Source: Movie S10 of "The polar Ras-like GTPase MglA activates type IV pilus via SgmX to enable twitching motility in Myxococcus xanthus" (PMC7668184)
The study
The authors ask how type IV pili, retractable surface filaments used for twitching, are controlled at the cell poles. They examine the small GTPase MglA and a protein called SgmX, using mutants and fluorescent labelling of pilin, the pilus subunit.

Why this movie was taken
It combines two mutations, strain RM402. MglA-Q82A cannot hydrolyse GTP and is found at both poles; the sgmX gene is deleted. Cells also carry PilA-D71C, a pilin with an added cysteine, alongside normal pilin. The cysteine is labelled from outside with Alexa Fluor 488 dye, so brightness reports labelled pilin. Cells are on carboxymethylcellulose-coated glass, imaged by TIRF microscopy, which lights only the zone near the glass. Single greyscale panel; one frame every 2 s for 2 min. Scale bar 3 µm.

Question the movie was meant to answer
Where is labelled pilin in these double-mutant cells, and are any filaments visible over time?

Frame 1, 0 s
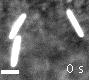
Three rod-shaped *Myxococcus xanthus* cells carry abundant Alexa 488 label along their whole bodies, and none shows a filament at a pole. In other work, type IV pili are built by polar machines that draw pilin from an inner-membrane pool. The ATPase PilB drives polymerisation and PilT drives depolymerisation, so a pilus extends, sticks and retracts, pulling the cell forward. Wild-type cells normally do this at one pole, the leading one, where MglA-GTP gathers; MglB stimulates GTP hydrolysis at the other.

MglA-Q82A stays GTP-bound and sits at both poles, so it could license pili at both. Deleting *sgmX* asks whether that signal needs SgmX to reach the machines: if it does, both poles should stay bare; if MglA bypasses SgmX, filaments should appear.

At this instant the poles look bare, including the two that nearly touch between the left-hand neighbours. One frame cannot separate absent pili from retracted ones, and thin filaments could be lost in the uneven background or lie above the TIRF zone. The body signal probably includes membrane pilin, though dye binding other surface thiols could contribute, and saturation hides any polar enrichment.

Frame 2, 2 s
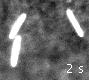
None of the three cells visibly extends a pilus in these 2 s: both poles of each still lack a clear filament, and the label stays on the cell bodies. A faint spur beside the lone cell's lower pole is no stronger than the background flicker, so I would not call it a pilus unless it persists or lengthens.

In other bacteria, type IV pili extend and retract at about half a micrometre per second (PMC13203629), so a working machine could have built a filament a micrometre or so long between these frames. The bare poles therefore fit MglA-GTP failing to activate the machines without SgmX, but a pause between extensions would look the same over so short a time.

The cells also hold their positions, which says little about pilus function yet: a wild-type cell twitching in a companion movie (S1) covers about 7.5 µm per minute, which is only about a quarter of a micrometre in 2 s, and cells also pause.

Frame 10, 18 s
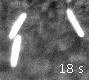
None of the three cells builds a recognisable pilus over these 16 s. All six poles stay bare in the frames examined, and the faint spur by the lone cell's lower pole does not persist or lengthen, so it was probably background.

A working machine could have completed several extensions and retractions in this time. A shared pause across all six poles is therefore less likely than at 2 s, and the case that MglA-GTP needs SgmX to activate pilus formation is stronger. Very short or brief filaments could still escape detection. Nor can the label show whether the machines are missing from the poles or assembled but idle.

The cells also stay within about 0.05 µm of where they began and remain strongly labelled. A wild-type cell twitching at the speed seen in a companion movie (S1), about 7.5 µm per minute, would have gone about 2 µm. The stillness fits a lack of pilus pulling, but only as secondary evidence: in another companion movie (S4) a cell without MglA stays put even though it puts out occasional pili.

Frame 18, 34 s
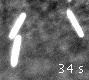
The three cells still form no visible pili: all six poles remain bare to 34 s, and no filament appears and then withdraws. With more than half a minute now covered, synchronised pauses at every pole are an even poorer explanation, so the result continues to fit MglA-GTP needing SgmX to drive detectable pilus formation.

Bare poles alone do not show which step fails: the machines may seldom start polymerising pilin, or PilT may remove each pilus while it is still too short to detect. In other work, cells lacking SgmX shed no detectable pili, but cells lacking both SgmX and PilT shed some, far fewer than cells lacking PilT alone (PMC7519303). SgmX is therefore important but not strictly essential for extension, and retraction probably clears the few pili that do form. The inference also depends on MglA-Q82A cells with intact *sgmX*; in the companion movie of those cells (S5), fine filaments come and go at many poles.

The cells neither glide forward nor draw apart where two poles nearly touch, so there is still no sign of pilus pulling.

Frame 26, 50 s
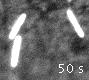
The three cells still put out no filament that I can distinguish from background through 50 s, and they hold their positions, so the double mutant shows no sign of pilus activity. A faint streak beside the lone cell's upper pole runs along the edge of a dark background patch and does not clearly extend or withdraw, so I would not count it as a pilus.

In other work, SgmX is a tetratricopeptide-repeat protein, a type that commonly acts as a binding scaffold, and it interacts with MglA-GTP. The persistently bare poles fit a pathway in which SgmX relays MglA's signal to the pilus machines, so locking MglA in its GTP form cannot compensate for losing SgmX.

Strong body label argues against a simple lack of labelled pilin, if much of that signal is PilA. Because the bodies are saturated, however, bleaching could go unnoticed and make thin filaments harder to detect as the movie continues.

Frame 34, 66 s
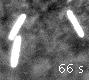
The double-mutant cells still show no pilus cycle through 66 s: no pole extends a thread that then shortens, and the label stays on the cell bodies. A diffuse, faint patch beside the upper pole of the upper-left cell recurs from about 56 s, but it is broad, has no clear connection to the pole and does not lengthen steadily, so it is probably background. The streak I noted near the lone cell's upper pole has not persisted as a line, which also argues against a pilus.

MglA-GTP at both poles could in principle license opposing pili that pull against each other, and in other work MglA-Q82A cells reverse more often than normal and gain little net ground (PMC7519303). Even so, several MglA-Q82A cells with intact *sgmX* move by micrometres within a minute in the companion movie (S5), whereas the two left-hand neighbours here have shifted only about 0.1 µm and the lone cell about half that. The lack of movement is thus consistent with losing SgmX. The missing filaments remain the stronger evidence, within the detection limits already noted.

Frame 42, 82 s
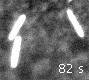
The double-mutant cells remain without visible pili to 82 s: none of the six poles sends out a thread that extends and withdraws. The two left-hand neighbours have shifted together by about 0.15-0.2 µm since roughly 40 s with no filament at their poles, far less than twitching would give, so loose attachment is as good an explanation as active movement. A faint streak now lies more than 3 µm from the lone cell's lower pole, but it touches no cell and runs along a bright band present there since the start. It is probably background, though a detached filament on the glass cannot be excluded; either way, it is not evidence of an active polar machine.

In other work, cells lacking SgmX still assemble the pilus machine's core, including the outer-membrane channel PilQ, at both poles, but the extension ATPase PilB almost completely loses its polar position; with MglA-Q82A and SgmX present, PilB instead shifts toward both poles (PMC7519303). The missing step here is therefore probably bringing PilB to otherwise assembled machines, which MglA-GTP does not do well without SgmX. Labelled pilin alone cannot show this.

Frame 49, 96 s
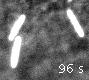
The double-mutant cells still build no visible pili through 96 s: all six poles stay bare. The streak I left open at 82 s as a possible detached filament broadens within seconds and then thins again, always within the bright band that has lain there throughout. That is how uneven background behaves; a filament stuck to the glass should have kept its shape.

The two left-hand neighbours are now displaced by about 0.2 µm from where they began, in the same direction, while the lone cell has moved only about 0.05 µm. The nearly touching poles keep their spacing: the narrow dark notch between them varies from frame to frame without opening steadily, and neither cell slims. The pair therefore moves as a unit rather than being pulled together or apart. A cell working its pili would more likely have moved on its own and much further, so this slow creep is probably passive or due to the separate gliding machinery, and it does not weaken the case that MglA-GTP needs SgmX to build pili.

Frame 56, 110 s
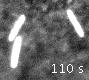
The double-mutant cells still show no pilus clearly extending and withdrawing through 110 s, and none advances. A short, faint streak, about 1.5 µm long, now lies beside the upper pole of the upper-left cell, on the flank opposite the diffuse patch I noted at 66 s. It reaches the blurred edge of the pole, so it is the best candidate so far for a rare pilus, but it stays barely above the background, runs out to the side and does not lengthen stepwise. I would leave it open.

The body label deserves more caution than I gave it at 50 s. In a companion movie (S9), cells that lack the extension ATPase PilB show no filaments, yet their bodies are just as prominently labelled. Bright bodies therefore do not require pili to have been built and withdrawn; the dye probably reaches pilin in the envelope, or binds other surface thiols, and an unmodified-pilin control would separate these. The label neither proves a normal pilin pool nor records past assembly. The supported reading is that MglA-GTP without SgmX does not sustain detectable pilus activity.

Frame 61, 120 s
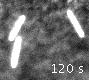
The double-mutant cells end the two minutes without any pilus I can identify with confidence: no pole sends out a thread that clearly extends and withdraws, and all three cells stay essentially in place, the left-hand pair still about 0.2 µm from where it started. The faint streak by the upper-left cell's upper pole weakens, hints at returning around 116-118 s and is hard to tell from background by 120 s. It never grows step by step from the pole, so it is more likely background than a pilus, though a rare one remains possible. The patchy signal that changes most lies between the cells and touches none of them.

Overall, MglA locked with GTP apparently cannot switch on normal pilus formation without SgmX, as expected if SgmX acts downstream of MglA. The companion movies support this: MglA-Q82A cells with intact *sgmX* (S5) show filaments at many poles, whereas a cell lacking only SgmX (S8) is as bare as these. Electron microscopy in other work found the same, with pili on about 80% of MglA-Q82A cells and on none of the cells that also lacked SgmX (PMC7519303). Three cells here cannot exclude rare, very short or out-of-plane pili.

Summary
In wild-type *M. xanthus*, MglA-GTP marks the leading pole, where PilB polymerises pilin into a pilus and PilT-driven retraction pulls the cell forward. Here MglA-Q82A is locked with GTP and sits at both poles, but SgmX is missing. The movie tests whether MglA can activate the machines alone.

From 0 to 120 s, none of the three cells extends a recognisable pilus, although working machines could have cycled many times. Faint streaks or patches near poles (2, 50, 66 s) and one away from the cells (82 s) behave like uneven background. A weak streak beside the upper-left cell's upper pole (108-118 s) reaches the pole's blurred edge but does not grow or withdraw in steps, so it is unresolved. The cell bodies stay strongly labelled.

The left-hand pair shifts together by about 0.2 µm, mostly between 40 and 96 s, while the lone cell shifts about 0.05-0.1 µm; no filament accompanies this. The simplest reading is that SgmX acts downstream of MglA-GTP to permit normal pilus formation.

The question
The labelled signal is essentially confined to the cell bodies, and I could identify no definite filament at any pole. The frames at 0, 18, 66, 96 and 120 s show this, and the frames between them agree.

The companion movies sharpen the answer. MglA-Q82A cells with intact *sgmX* (S5) show filaments at many poles, and these stay visible when that movie is reduced to the coarser detail of this one. Cells lacking only SgmX (S8) or PilB (S9) are as bare as the double mutant. In other work, about 80% of MglA-Q82A cells carried pili, but none did once *sgmX* was also deleted (PMC7519303).

The movie is clear for sustained, detectable pili in three cells, but not for rare, very short, unlabelled or out-of-plane filaments; the two nearly touching poles also mask each other. Saturation hides how pilin is distributed within each body. The movie cannot distinguish missing, idle or immediately retracting machines. In other work, losing SgmX leaves the core machine at both poles but nearly abolishes polar PilB, and deleting *pilT* as well restores some pili (PMC7519303), which favours rare extension plus retraction over absent machines.

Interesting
1. The bodies stay bright without visible pili. Cells lacking PilB (S9) are also prominently labelled, so this does not need earlier cycles of extension and retraction; dye probably reaches pilin in the envelope or binds other thiols. I am confident of the brightness, not of its source. Compare unsaturated images with unmodified-pilin cells.

2. The left-hand pair creeps about 0.2 µm as a unit, keeping the spacing between the cells, more than the lone cell. This could be pilus-independent gliding by the Agl-Glt machinery, or loose attachment and passive drift. Confidence is low for any active cause. Track many cells against fixed beads, with and without a gliding mutation.

3. The weak streak at 108-118 s, about 1.5 µm long, is the best candidate for a rare pilus. Confidence is low. Image many unsaturated cells at finer sampling, with and without PilT.

4. A bright spot about 1 µm beyond the lone cell's upper pole, cut by the frame edge, persists from 0 to 120 s without a visible link to it. It could be another cell's tip, a labelled vesicle or dye debris. I am fairly sure it persists, but not of its identity. A wider field with a membrane stain would help.

